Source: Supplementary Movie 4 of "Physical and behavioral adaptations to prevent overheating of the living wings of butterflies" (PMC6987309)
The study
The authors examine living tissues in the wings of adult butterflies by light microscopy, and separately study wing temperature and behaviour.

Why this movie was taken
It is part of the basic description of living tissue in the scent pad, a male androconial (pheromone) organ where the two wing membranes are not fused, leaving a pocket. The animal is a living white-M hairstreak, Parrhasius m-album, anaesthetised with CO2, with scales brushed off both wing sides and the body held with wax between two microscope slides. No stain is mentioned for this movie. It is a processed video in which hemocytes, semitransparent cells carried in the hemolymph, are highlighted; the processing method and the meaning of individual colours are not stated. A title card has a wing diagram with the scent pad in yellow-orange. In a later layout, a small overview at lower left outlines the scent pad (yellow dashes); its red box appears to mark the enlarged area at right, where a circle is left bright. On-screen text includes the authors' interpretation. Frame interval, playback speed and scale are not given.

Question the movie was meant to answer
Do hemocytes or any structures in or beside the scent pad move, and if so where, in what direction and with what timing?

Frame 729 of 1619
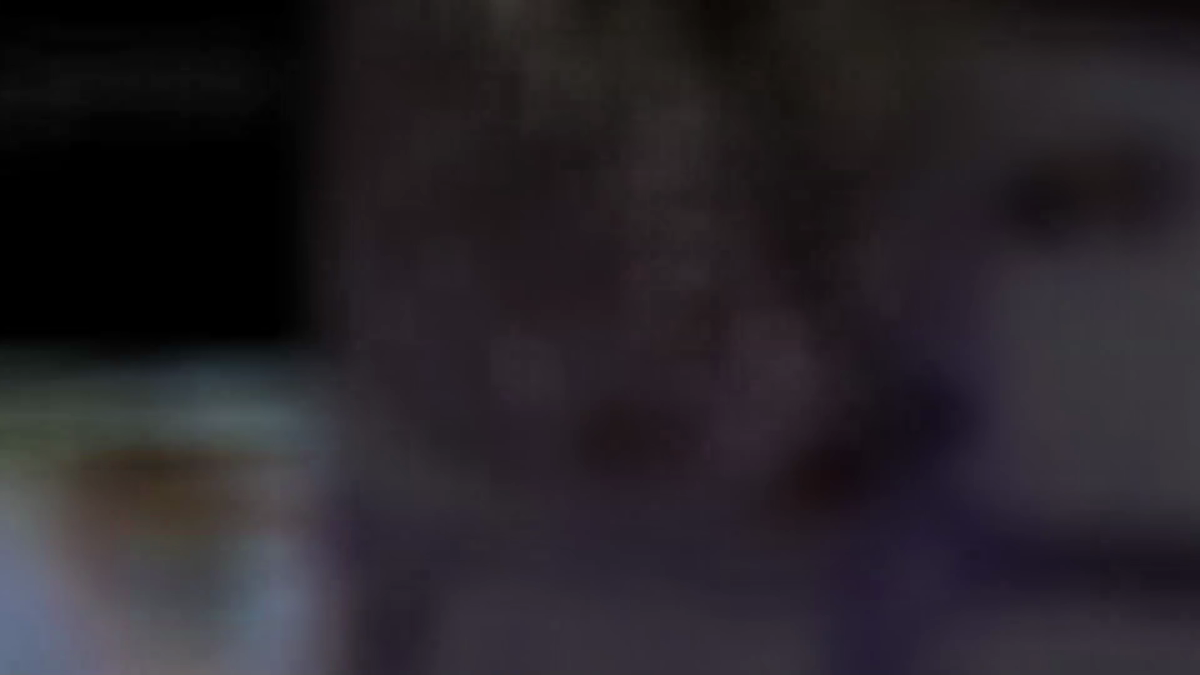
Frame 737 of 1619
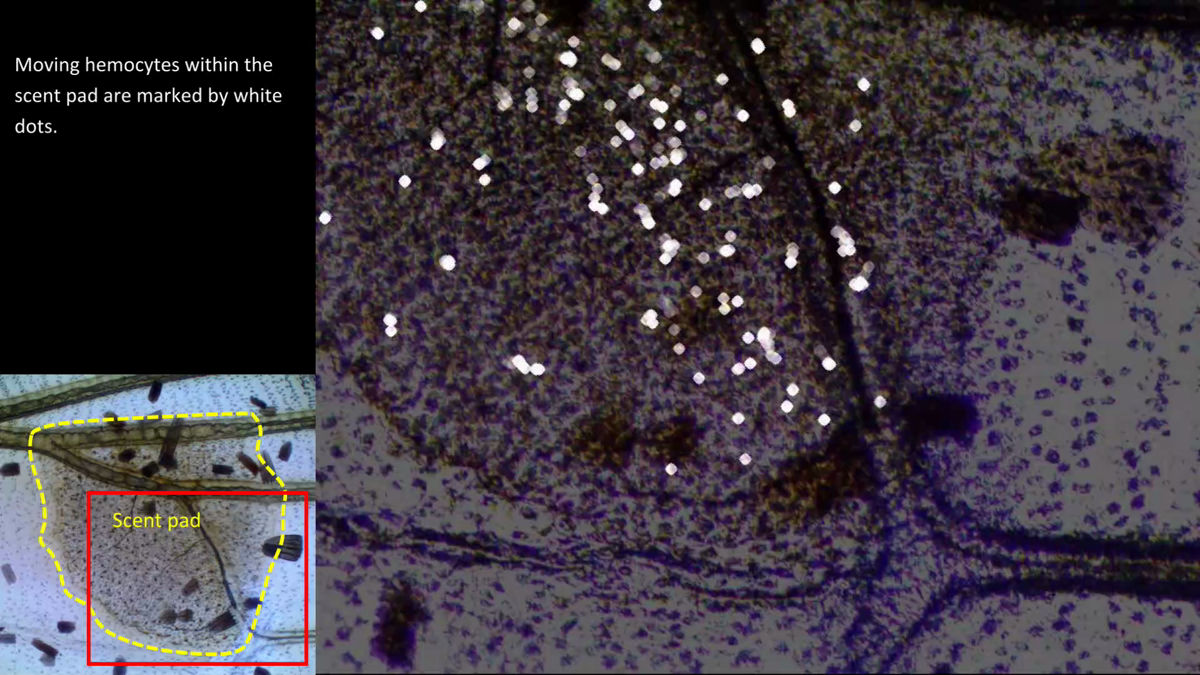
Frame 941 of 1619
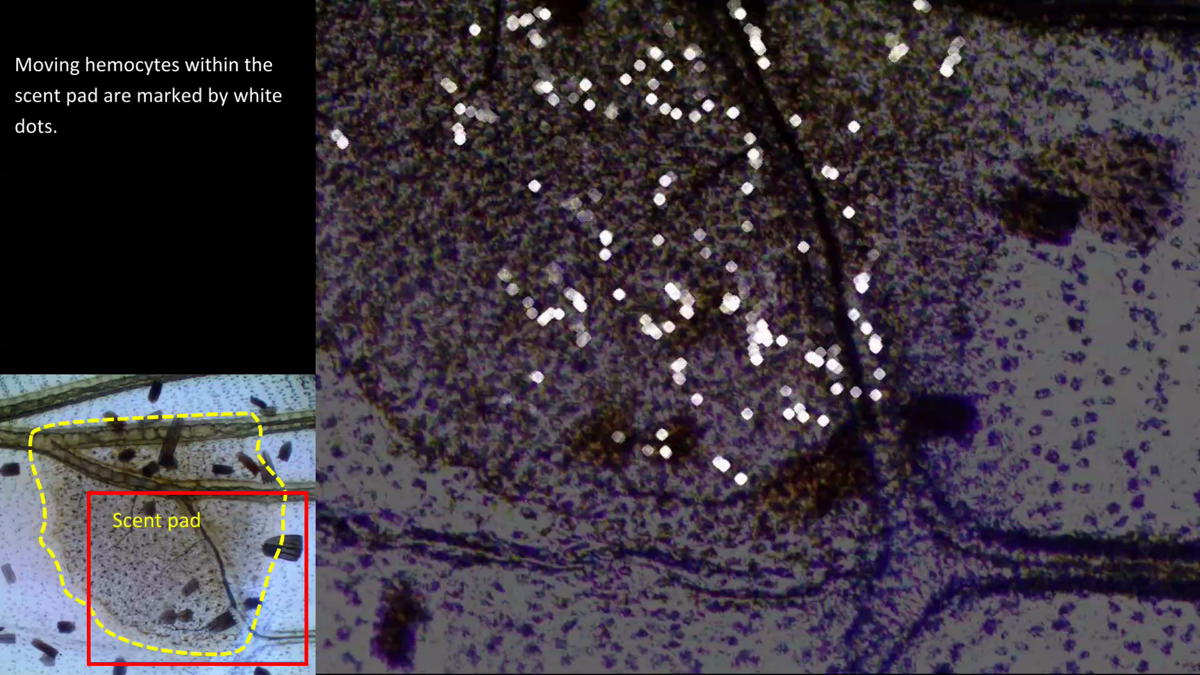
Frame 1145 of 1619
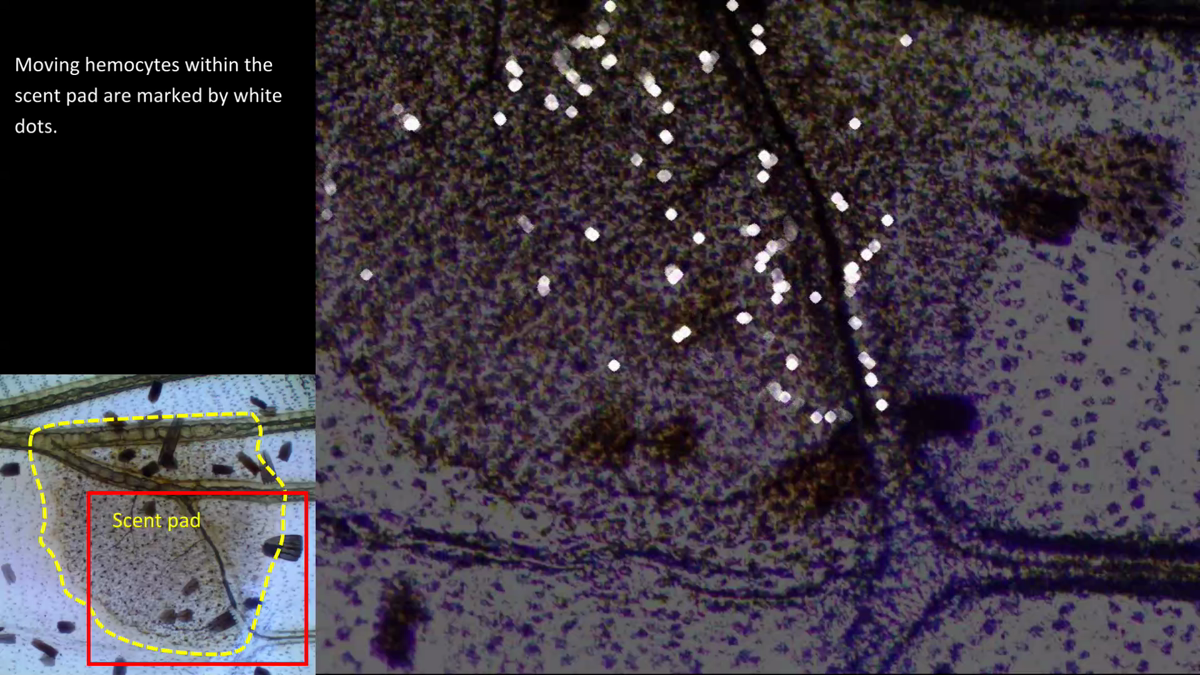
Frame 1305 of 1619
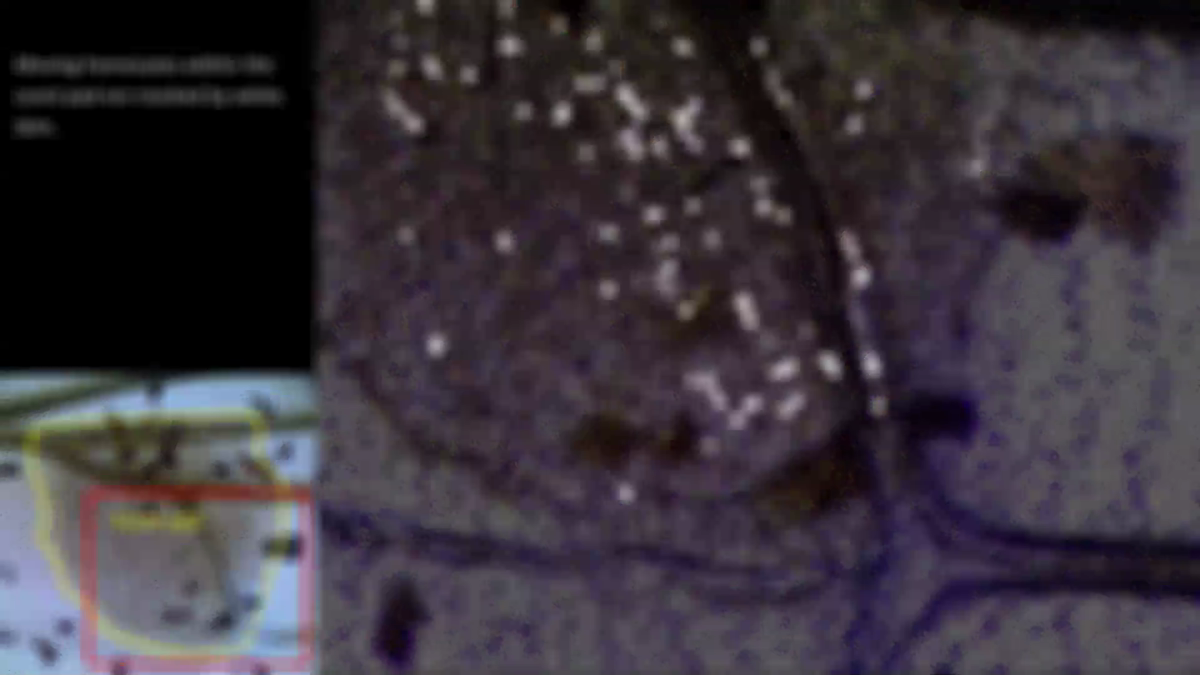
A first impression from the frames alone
A mark recurs at almost the same point at the channel mouth, where the distal file of hemocytes ends. In most sampled frames of the rear view (737, 878, 924, 941, 970, 1016, 1062, 1109, 1145, 1155, 1201, 1293, 1305) one mark lies at nearly the same place beside the branch tip; it is faint at 785 and missing at 1247. The distal file ends there and no marks continue along the channel. The notes do not describe this. Inference: (a) cells may queue or pause at a narrow inlet or valve to the wing heart before being drawn through; (b) one cell or tissue flap may be anchored there and rocked by the beat, so the processing marks it as moving; (c) the mark may simply be where detection stops. Explanations (a) and (b) would locate the pump's inlet, which the caption does not do.

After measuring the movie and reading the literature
Lingering dot overstates brief stops at channel mouth
A white dot lingers where blood cells leave a butterfly's scent pad, but in the unmarked video the spot changes only in four short episodes that begin as dots arrive, so the dot mixes brief real stops with a marking effect and does not locate the wing pump's inlet.

Blood cells leaving the scent pad of a white-M hairstreak run down the distal side of a vein branch towards a beating junction. The reader saw a dot recurring where this file ends and asked whether cells queue at the pump's inlet, an anchored object rocks there, or marking stops.

What cannot be settled comes first. The marking method is not given in the passages read, only every third frame was available, no anatomy of the branch tip is shown, and this is one animal.

The dot is real: 152 of 188 sampled frames. It is not fixed, and for a time drifts upstream. It is not unique: another dot is on in all 188 frames, and 11 of 49 long tracks are as slow or slower.

Supplementary Movie 5 is the unmarked version, aligned to about a tenth of a pixel. At the dot's usual place the raw image keeps returning to one baseline and departs from it in four episodes of 9 to 20 sampled frames, roughly one to two and a half beats. In 105 of 153 dot-on frames that place is at baseline. Altered frames are no commoner with the dot on (48 of 153) than off (15 of 35), a difference that is not significant; counts vary with threshold and position, and two neighbouring positions favour the dot. A graded score is about typical for the pad.

One result goes against a pure artefact. All four episodes begin within one sampled frame of a strong burst of newly lit dots at the mouth (shift test p=0.011, post hoc); five of the nine strongest bursts have no episode. So things probably do arrive and stop briefly here. But comparable raw changes are common: 70 patches inside the pad against none in an outside-pad control area over one interval.

Raw change also continues past the last dot. About 30 pixels on, a strong lasting change appears at frame 997, and no dot is drawn there in any frame. I infer that an object moved in and stopped; its identity is untested. Beat-driven motion is strong in that channel and weak at the mouth, which may be why marking ends.

Four arrivals are too few to test beat gating. The only independent processed movie shows no persistent outlet dot in its usable section.

The paper already draws this route into the circled heart and says cells trickle. Nearest known is stop-and-go flow and sticking in grasshopper wings. What remains is a near-constant dot made largely by marking, over brief stops; it does not identify an inlet or valve. Full-rate original video and sections of the tip would decide.

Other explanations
(a) Specific narrow inlet or valve where cells queue. FOR: 4 of 4 episode onsets match bursts. AGAINST: 5 of 9 bursts have no onset; 70 comparable raw changes lie elsewhere in the pad; one lasting change lies farther down at y 430; four burst phases were scattered (-123, 1, 76, 64 degrees), though n=4 is too few to exclude gating. No anatomy. Probability 0.15.
(b) One anchored cell or flap rocked by the beat. FOR: a beat-modulated patch at (876,392-396) overlaps the dot's place for part of 856-990; dot centroid has 3.5-7x beat-band power. AGAINST: (880,404) has near-background beat power; raw pixels return to one baseline between 4 episodes; stronger beating downstream has no dot. Probability 0.12 as main cause; it may help hold a tracker.
(d) Compression or swaying scale. Periodic keyframe jumps exist, but changed blobs number 0 in the outside-pad control area. Probability below 0.05.

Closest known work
PMC10036482 (opened), nearest: grasshopper wings have pulsatile flow in which particles go forward then stop or reverse, and hemocytes and particles get stuck on tissues. Differs: veins, thoracic wing hearts, injected tracers. 
PMC6987309 (source, opened): same route, heart and trickling; no dwell described. 
PMC6121077 (opened): mosquito hemocytes attach and detach at heart openings; labelled cells, known anatomy, dorsal vessel. 
PMC7688319 (not opened; abstract only): infection-induced hemocyte aggregation on insect hearts.
Left as new: only four short stops at this one outlet, in one animal, with objects not identified.

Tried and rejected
My first draft picked bursts by eye (three of four followed by a raw change); the ranked count replaces it: 4 of 9 bursts have an onset, 4 of 4 onsets have a burst. It also read 31% on against 43% off as evidence; that contrast is not significant. Count depends on threshold and position: at (880,404) 42-63 of 153 on and 13-16 of 35 off; at (878,400) 2-65 on and 0-16 off (860-930 baseline). 
Permanent anchored object rejected as a full account. Beat-phase gating undecided at n=4. Temporal SD and spectra at the mark dominated by slow change. Replay of the clip: no matching lag (best 0.07). Automatic episodes on whole-clip medians missed long states. Strict global mask not shown. Positive control: newly lit dots coincide with raw steps 9.5 against 5.2. Movie 6's 1x occupancy was contaminated by fixed graphics.

